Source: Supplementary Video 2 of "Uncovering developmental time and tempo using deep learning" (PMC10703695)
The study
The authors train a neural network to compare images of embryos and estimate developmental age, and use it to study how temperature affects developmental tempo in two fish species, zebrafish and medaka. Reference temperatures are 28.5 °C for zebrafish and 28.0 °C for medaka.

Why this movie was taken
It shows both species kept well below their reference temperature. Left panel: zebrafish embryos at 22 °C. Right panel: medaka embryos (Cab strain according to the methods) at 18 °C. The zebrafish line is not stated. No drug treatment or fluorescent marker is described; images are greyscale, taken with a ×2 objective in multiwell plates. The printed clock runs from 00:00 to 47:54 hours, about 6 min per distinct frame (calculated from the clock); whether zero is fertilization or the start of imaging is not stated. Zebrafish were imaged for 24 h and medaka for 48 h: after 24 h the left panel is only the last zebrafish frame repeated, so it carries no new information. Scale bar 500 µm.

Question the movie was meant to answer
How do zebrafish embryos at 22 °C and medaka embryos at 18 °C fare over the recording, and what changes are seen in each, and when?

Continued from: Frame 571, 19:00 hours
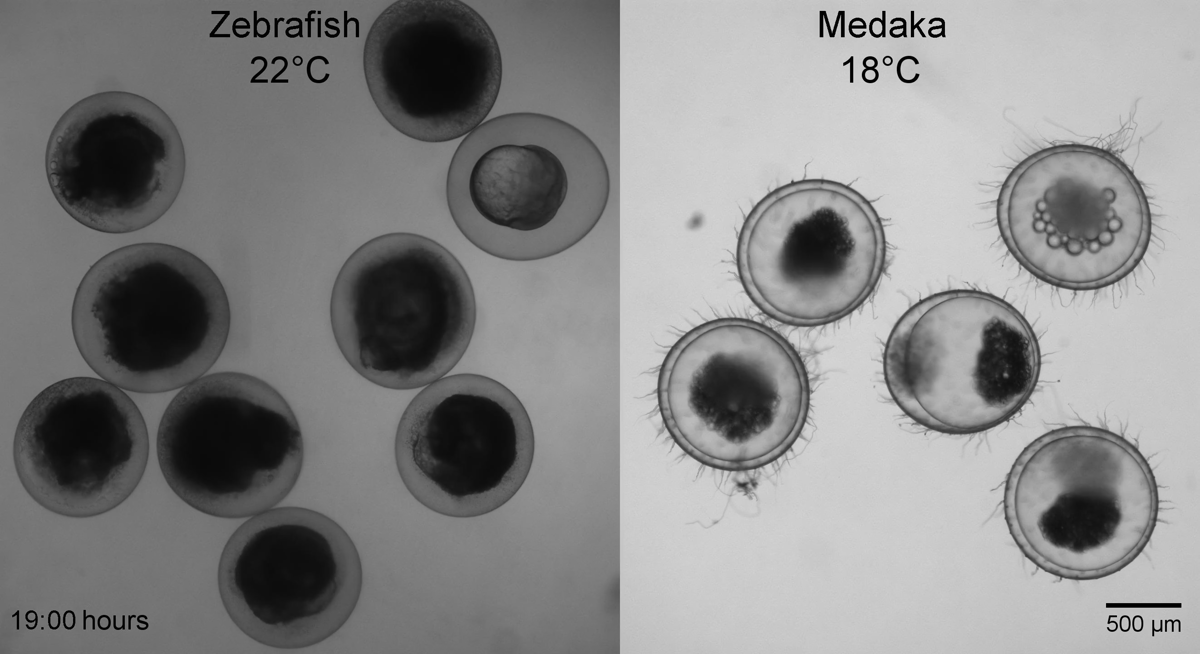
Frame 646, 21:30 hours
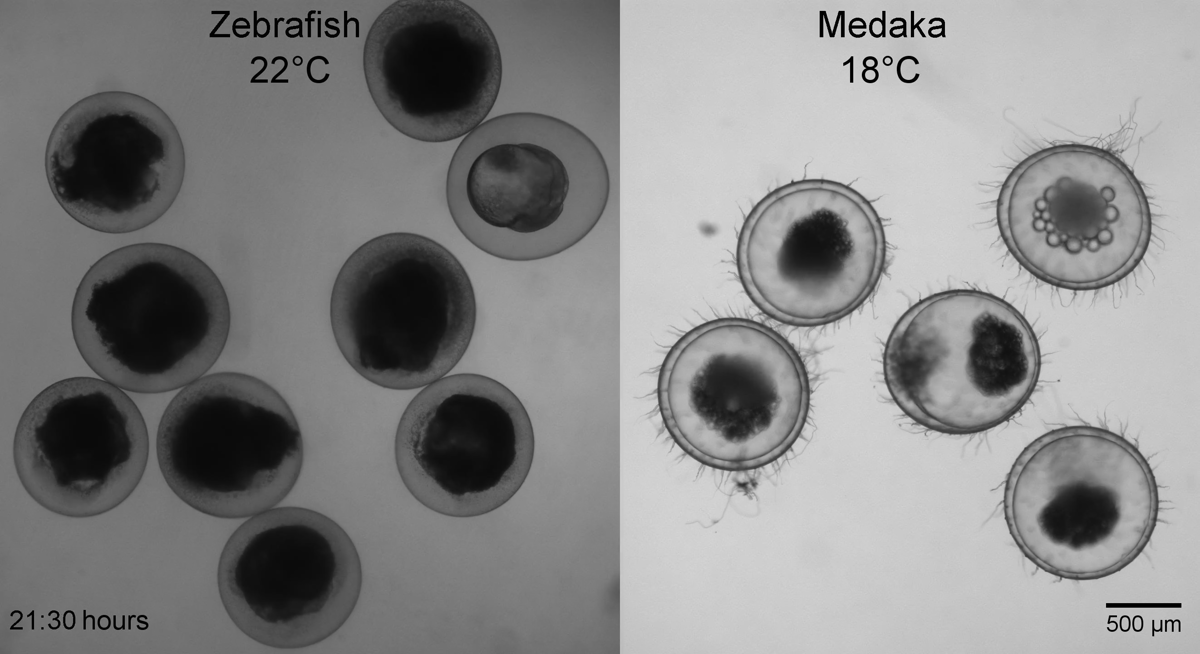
The last zebrafish embryo with translucent yolk is still being pinched at its blastoderm margin. The notch on one side slowly deepens and lobes bulge beside it, while a dark patch develops in its yolk, first faint at about 20:30 and obvious by 21:06. A contractile margin squeezing poorly covered yolk remains plausible, and the patch may be the start of yolk coagulation, although tissue piling up or turning could also darken it. In the eight opaque zebrafish, ragged masses settle or shrink a little, as expected of precipitated yolk rather than living tissue.

The central medaka keeps deteriorating. Dark, clumped material thickens at its cap and spreads across the once-sharp yolk boundary, which supports blastoderm breakdown or yolk leakage over a simple change of view. Its oil mass also shifts inward, so some rotation contributes. The lower-right egg now begins a similar change: its smooth grey cap, steady for many hours, fades from about 20:12 and is palest near 21:12, while its oil only creeps a little further inward. The central egg's cap faded in the same way just before mottled material replaced it, so early blastoderm failure is possible here, with cap thinning or tilting as alternatives. The other three medaka barely change, without clear epiboly.

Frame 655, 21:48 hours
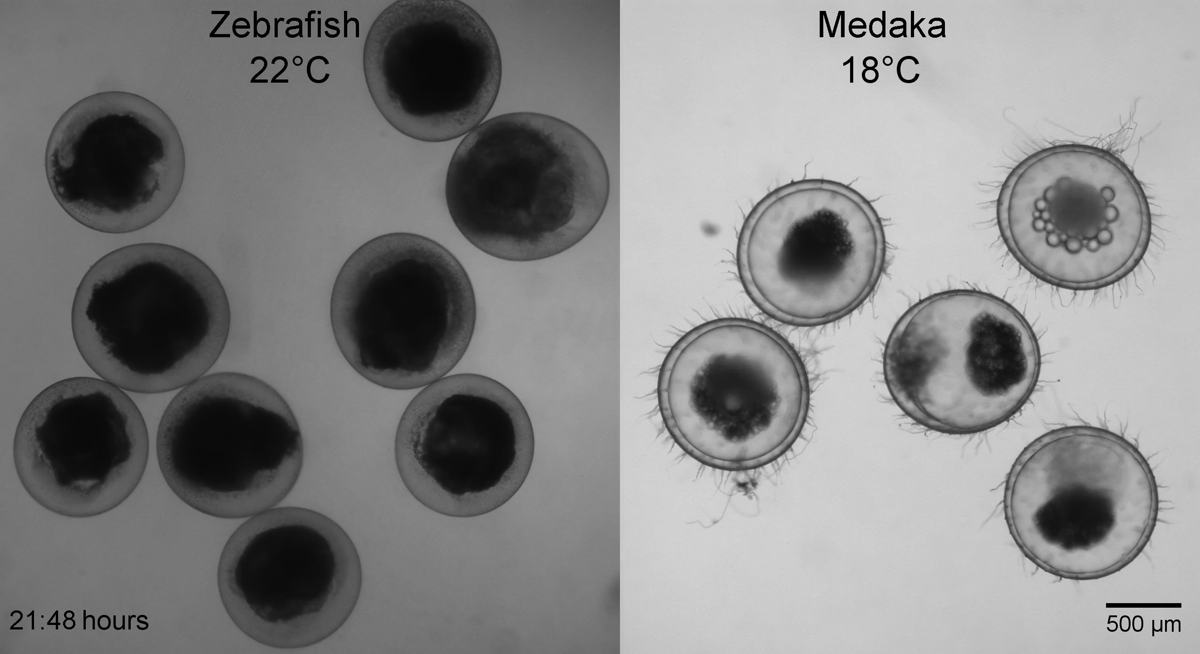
The last zebrafish embryo collapses, so all nine are lost before 22:00. Between 21:30 and 21:36 its shallow notch becomes a deep cleft, setting a rounded lobe apart from an elongated, still partly translucent body, while a faint cloud beside them may be the first leaked yolk. By 21:42 the outline is ragged and swollen, and by 21:48 dark material fills much of the chorion. Mechanical failure therefore comes first and widespread darkening follows within about 12 minutes, which fits yolk proteins precipitating after the membrane tears. Hours of slow pinching before this favour excessive tension at the blastoderm margin, but a weakened yolk membrane herniating would look similar. The chorion stays intact, so the failure is in the embryo itself.

The lower-right medaka's cap region begins to darken again, but with a grainier texture than the smooth haze it lost, as its oil starts to shift outward. Tilting contributes, yet the change of texture fits a blastoderm losing its even packing. The central medaka's dark cap material is little changed, and no medaka collapses like the zebrafish.

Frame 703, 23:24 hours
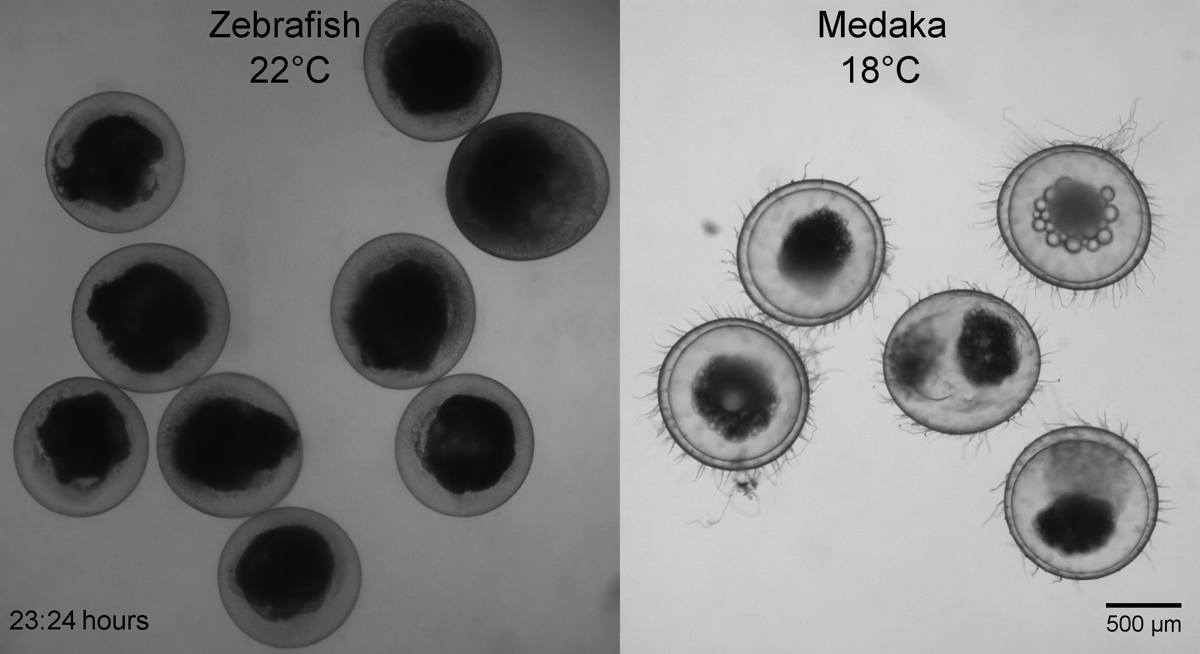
The central medaka egg probably suffers a sudden rupture of its yolk envelope. Its oil mass drifts slowly inward and the gap beside its yolk narrows until about 23:18, then by 23:24 the smooth yolk outline gives way to fine folds and loose curved strands. Membrane going slack as yolk spills into the perivitelline space would explain this, and the earlier dark, clumped cap supports a blastoderm already breaking down. Strong surface contraction could also wrinkle the yolk, but would less easily account for the loose strands. The released yolk stays clear so far, unlike the zebrafish yolk, so opacity alone is not a reliable sign of death across the two species.

The lower-right medaka repeats the central egg's earlier sequence about four hours later: after its smooth cap faded, a darker, mottled band covers the same region by about 22:06 and persists. Blastoderm breakdown is therefore probable there too, although its yolk outline stays intact and some tilting of the egg contributes. The other three change little. The last zebrafish's coagulum nearly fills its chorion by about 22:18, completing its collapse; the other eight remain inert.

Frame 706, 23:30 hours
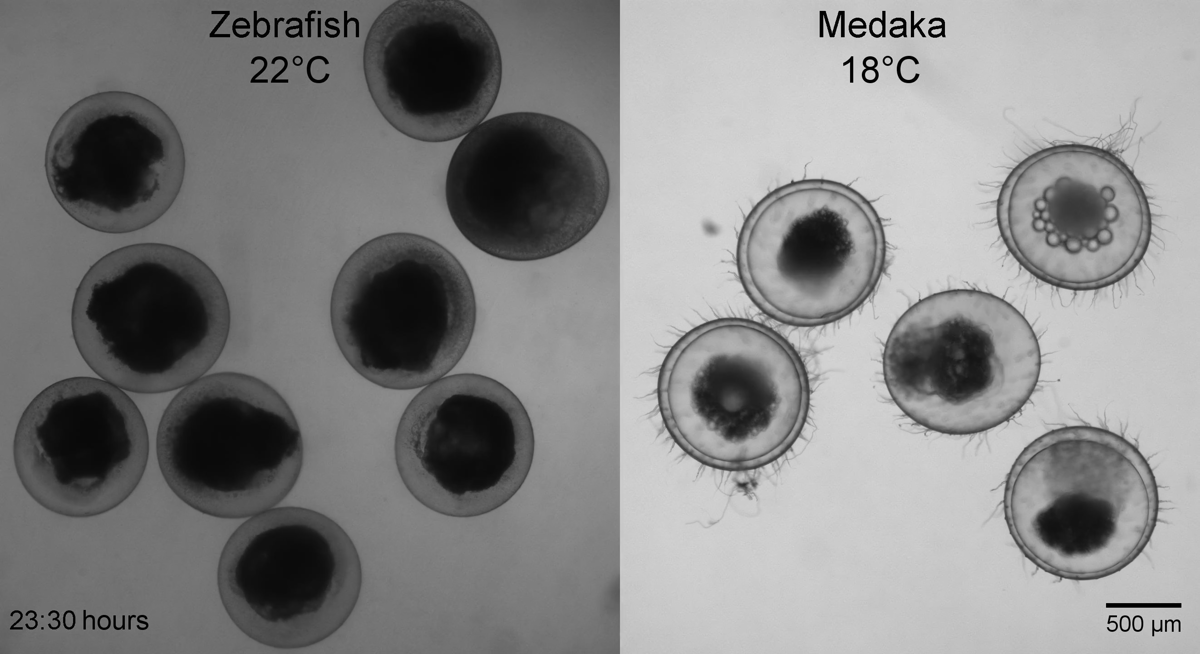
The central medaka egg's yolk sphere has collapsed, which strongly supports rupture of its yolk envelope. Within six minutes the oil mass is drawn across to meet the dark cap material, and the loose folds that filled the egg are gone. A thin, wavy film now hugs the oil mass, probably the slack envelope recoiling around what it still holds, while clear fluid fills the rest of the chorion. Whole-egg rolling explains this poorly, because the cap material stays nearly in place while only the oil travels. Contraction of a still-living surface layer could help pull the film in, but an intact yolk could not shrink this much so quickly. The released yolk remains clear, perhaps because medaka yolk proteins stay dissolved in the chorion fluid, and the chorion itself holds its shape.

The other four medaka keep a smooth yolk outline inside the chorion and do not change, so this is one egg's failure. The nine collapsed zebrafish are unchanged.

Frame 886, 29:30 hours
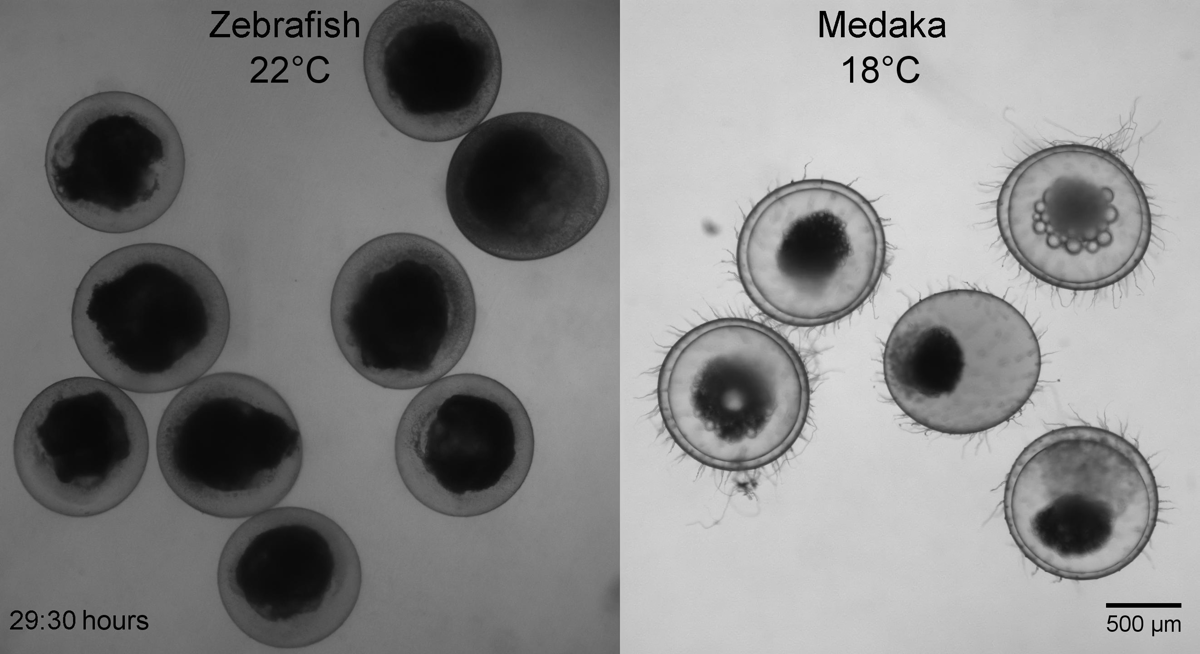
The central medaka egg finishes collapsing and then becomes inert, as expected of a dead egg. Within an hour its loose film disappears and its oil droplets draw into a dense mass against the clumped cap remains; by about 25:30 the mass is tighter still, and then it hardly changes. The slack envelope probably recoils around the oil until its tension is spent, with droplets packing or fusing inside. The fluid left around it, clear at first, dims evenly by about 12% between 23:40 and 26:06, so the released yolk probably becomes faintly turbid, though far less than in zebrafish.

The other four medaka keep a smooth yolk outline, with only minor changes in the oil, such as a sharper bright spot in the lower-left egg. In the lower-right egg the mottled cap material persists and extends a little to one side. None shows clear epiboly, which could mean very slow development at 18 °C or arrest. The zebrafish were already lost, and their panel is a repeated frame after 24:00.

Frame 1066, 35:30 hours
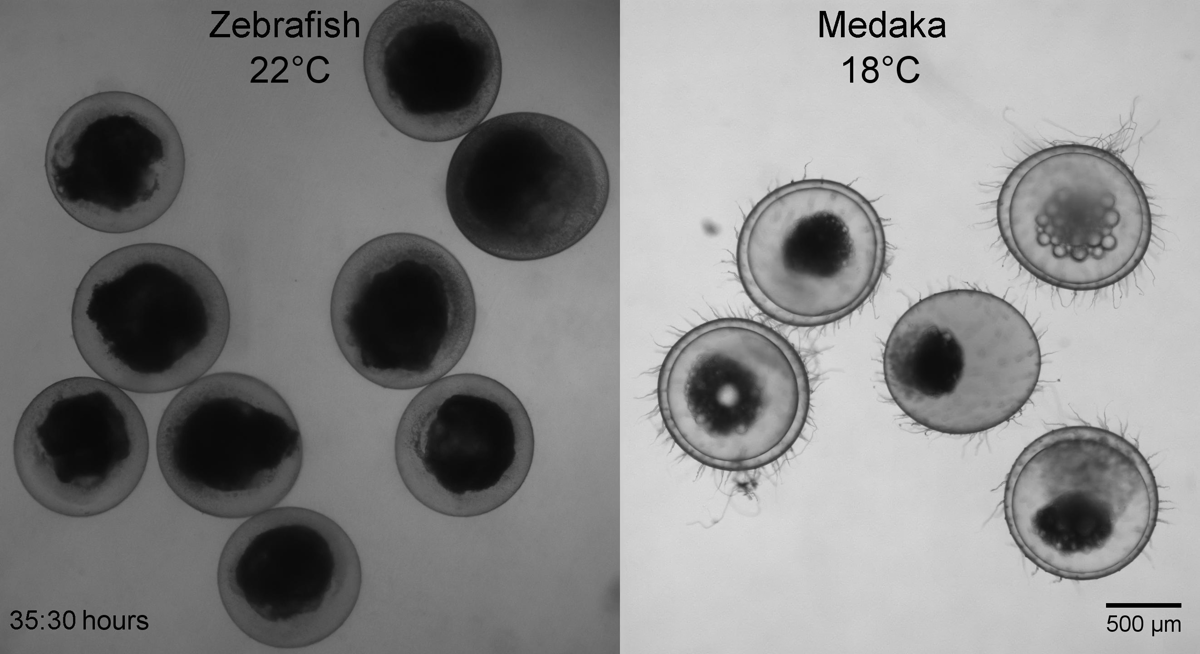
Three of the intact medaka start to move, so they are probably still alive; slow turning of the whole egg explains the change best, although early spreading of the blastoderm could contribute. In the lower-left egg, the dark haze beside the oil draws away until, by about 34:30, a separate grey crescent lies over the yolk. The upper-left egg changes similarly but later: by 35:30 its haze has left the oil and a fainter shadow lies beyond it. A cap that was hidden behind the oil and now tilts into view could produce both; so could cells moving outward over the yolk.

In the upper-right egg, the dense central shadow pales and shifts to one side while the droplets edge the other way and show farther inside the ring. Cap and oil moving in opposite directions fit a tilting axis. No advancing cell margin is clear, so epiboly is not established. By 34:00–35:30 the change from frame to frame is about twice as large in the lower-left and upper-right eggs as in the ruptured egg, which makes complete arrest less likely.

The lower-right egg is as still as the ruptured one. Its mottled cap material now extends along one flank and its oil droplets become more distinct. The ruptured egg remains inert apart from small bright spots in its oil.

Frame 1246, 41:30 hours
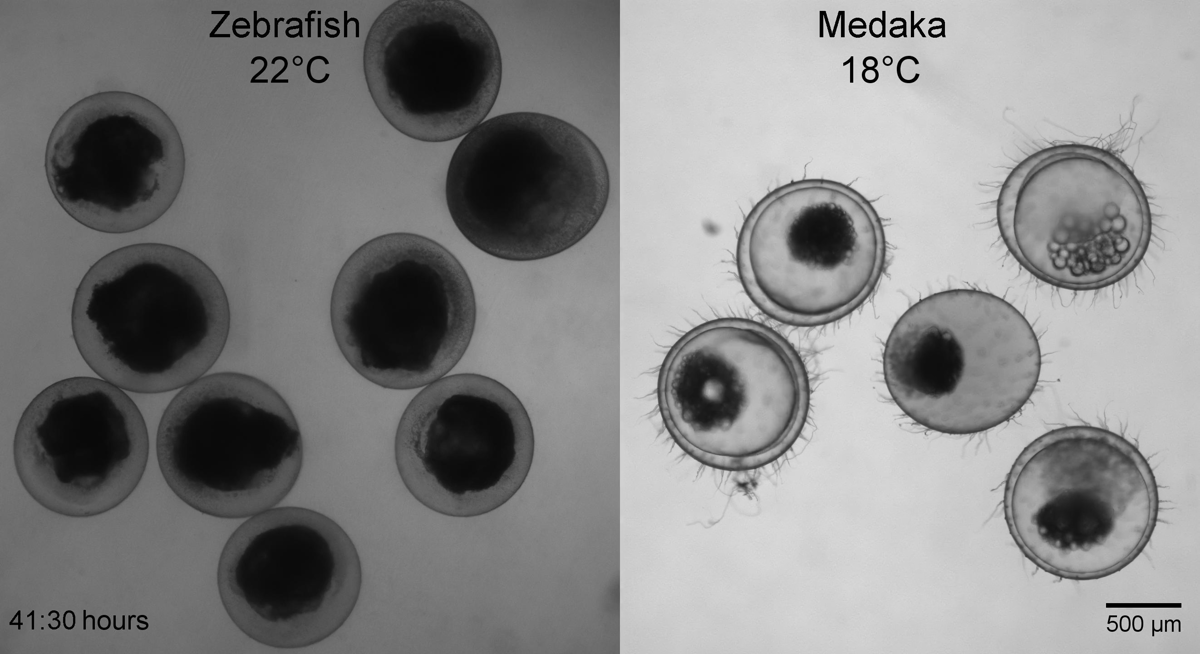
Three intact medaka eggs are slowly turning until their blastoderms come into profile, so turning explains the changes since about 32:00 better than cell spreading. In the lower-left egg, the crescent reaches the yolk margin and darkens by about 37:30, and the oil later shifts the opposite way. The upper-left egg follows: its haze becomes a thin band at the edge by about 38:30–40:30 as its oil moves away. In the upper-right egg, a pale crescent gradually opens between yolk and chorion, and the droplets slide to the opposite side, fastest after 40:30. Buoyant oil could drive such turning as the cell cap's weight changes, and so could weak contractions of the embryo's surface.

These crescents are probably blastoderms still confined to the animal side, though widened perivitelline space could contribute in the upper-right egg. Clear epiboly is still lacking, which fits very slow development or arrest; passive rolling does not prove life, but the smooth yolks remain intact.

The lower-right egg does not turn and changes as little as the ruptured central egg, despite its smooth yolk outline, so its survival is doubtful.

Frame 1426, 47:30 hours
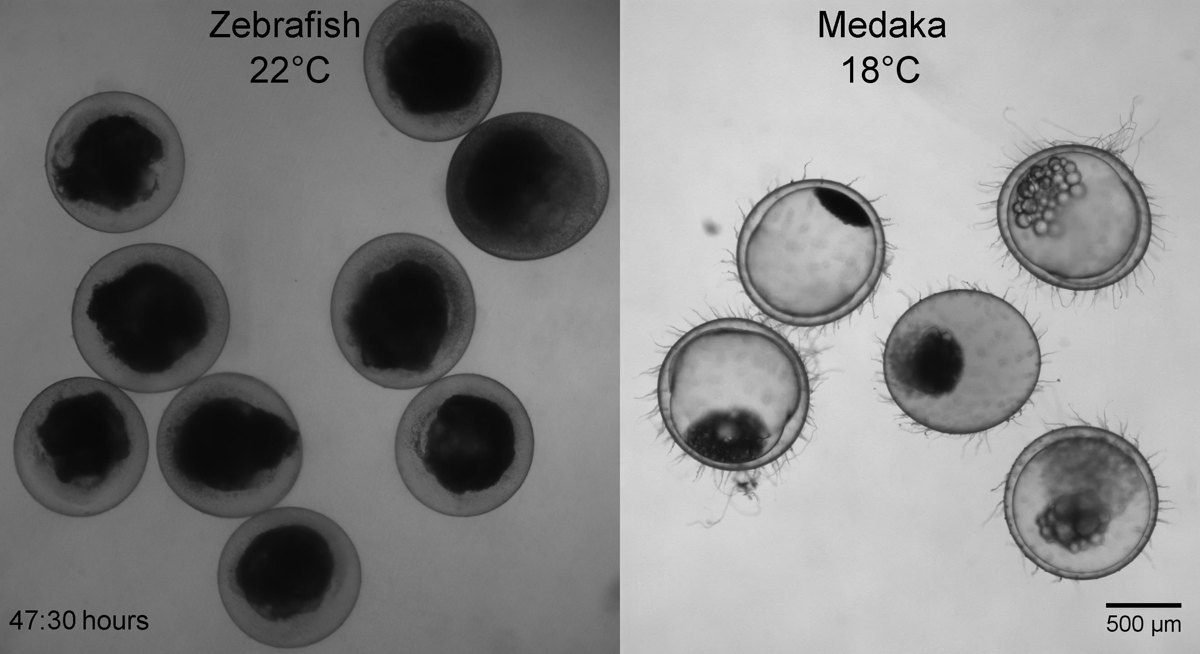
Three medaka embryos are now rotating persistently inside their chorions, which probably means they are alive and contracting. In the lower-left egg, the oil moves from beside the chorion round through every side and completes about one circuit in five hours, with a pause near 45:00–46:12 as it tilts off the rim. The upper-right egg's droplets cross from one side to the other, fastest between about 43:30 and 45:00. The upper-left egg holds nearly still until about 44:30, then its oil swings into profile as a flattened lens. Buoyancy should bring the oil to rest, so it explains such circling poorly. Shared currents are also unlikely, because the chorions and the lower-right and ruptured eggs stay still in the same dish. In other medaka work, rhythmic contraction waves cross the embryo's surface from around gastrulation and can turn the egg.

The yolk outlines are no longer round: shallow pinches and small thickened knobs, probably edges of the blastoderm, travel with the oil in the lower-left egg. In the upper-right egg a dark cap spans roughly a third of the yolk outline opposite the oil between about 44:42 and 46:18, so some spreading is possible, but no margin can be followed through the turning.

In the lower-right egg, oil droplets become larger and more distinct between about 44:18 and 45:06, probably by fusing, beside persistent mottled tissue. The ruptured egg stays inert.

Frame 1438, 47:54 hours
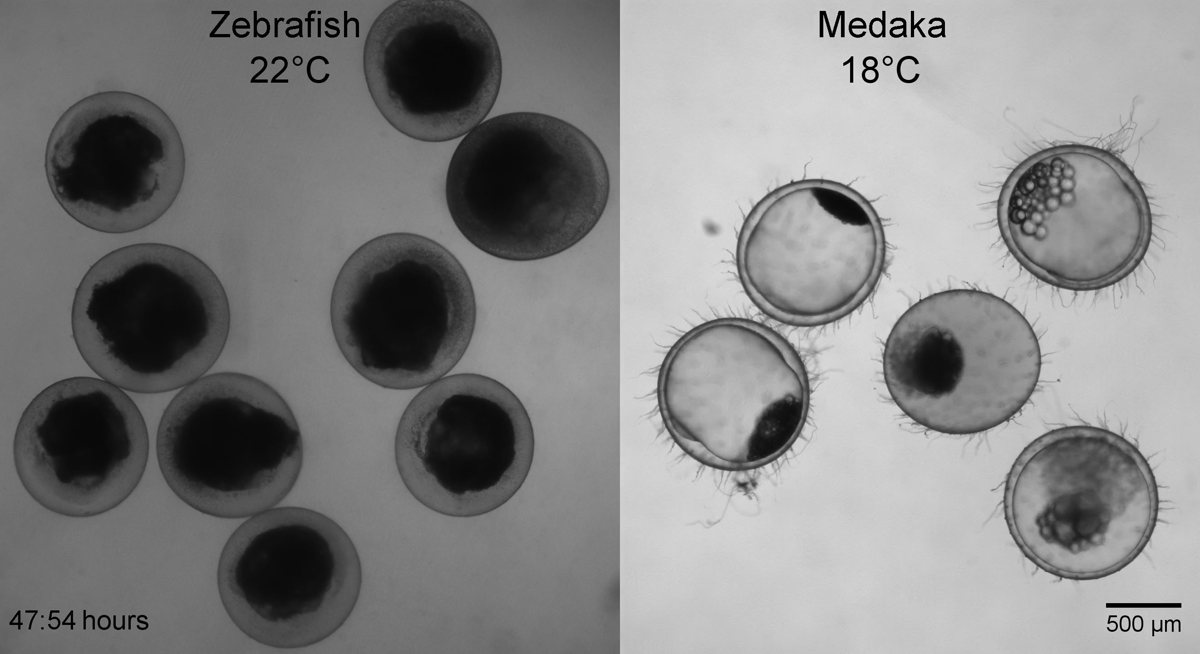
The surface layer of the lower-left medaka embryo is probably contracting and turning the egg. Its yolk is pinched on two sides. Both constrictions and the oil shift in the same rotational sense, the oil by about 11° in the first six minutes and 21° in the last, nearly 60° in all by 47:54. The turning is therefore uneven and about twice as fast as its five-hour average, which fits pulses of contraction better than steady drift. The constrictions mostly travel with the oil, so a wave sweeping across the surface is not shown.

In the upper-right embryo, gaps beside the yolk shift and shrink within minutes as the oil slides to one edge and the yolk rounds up. Some thin crescents I read as blastoderms are therefore probably gaps left by surface contraction.

The upper-left egg barely changes. The lower-right egg keeps its yolk outline but, with its mottled cap and lack of movement, may already be dead, and the ruptured egg stays inert. The recording ends with four of five medaka yolks intact at 18 °C, three of them moving and none with clear epiboly, whereas all nine zebrafish collapsed before 22:00 at 22 °C.

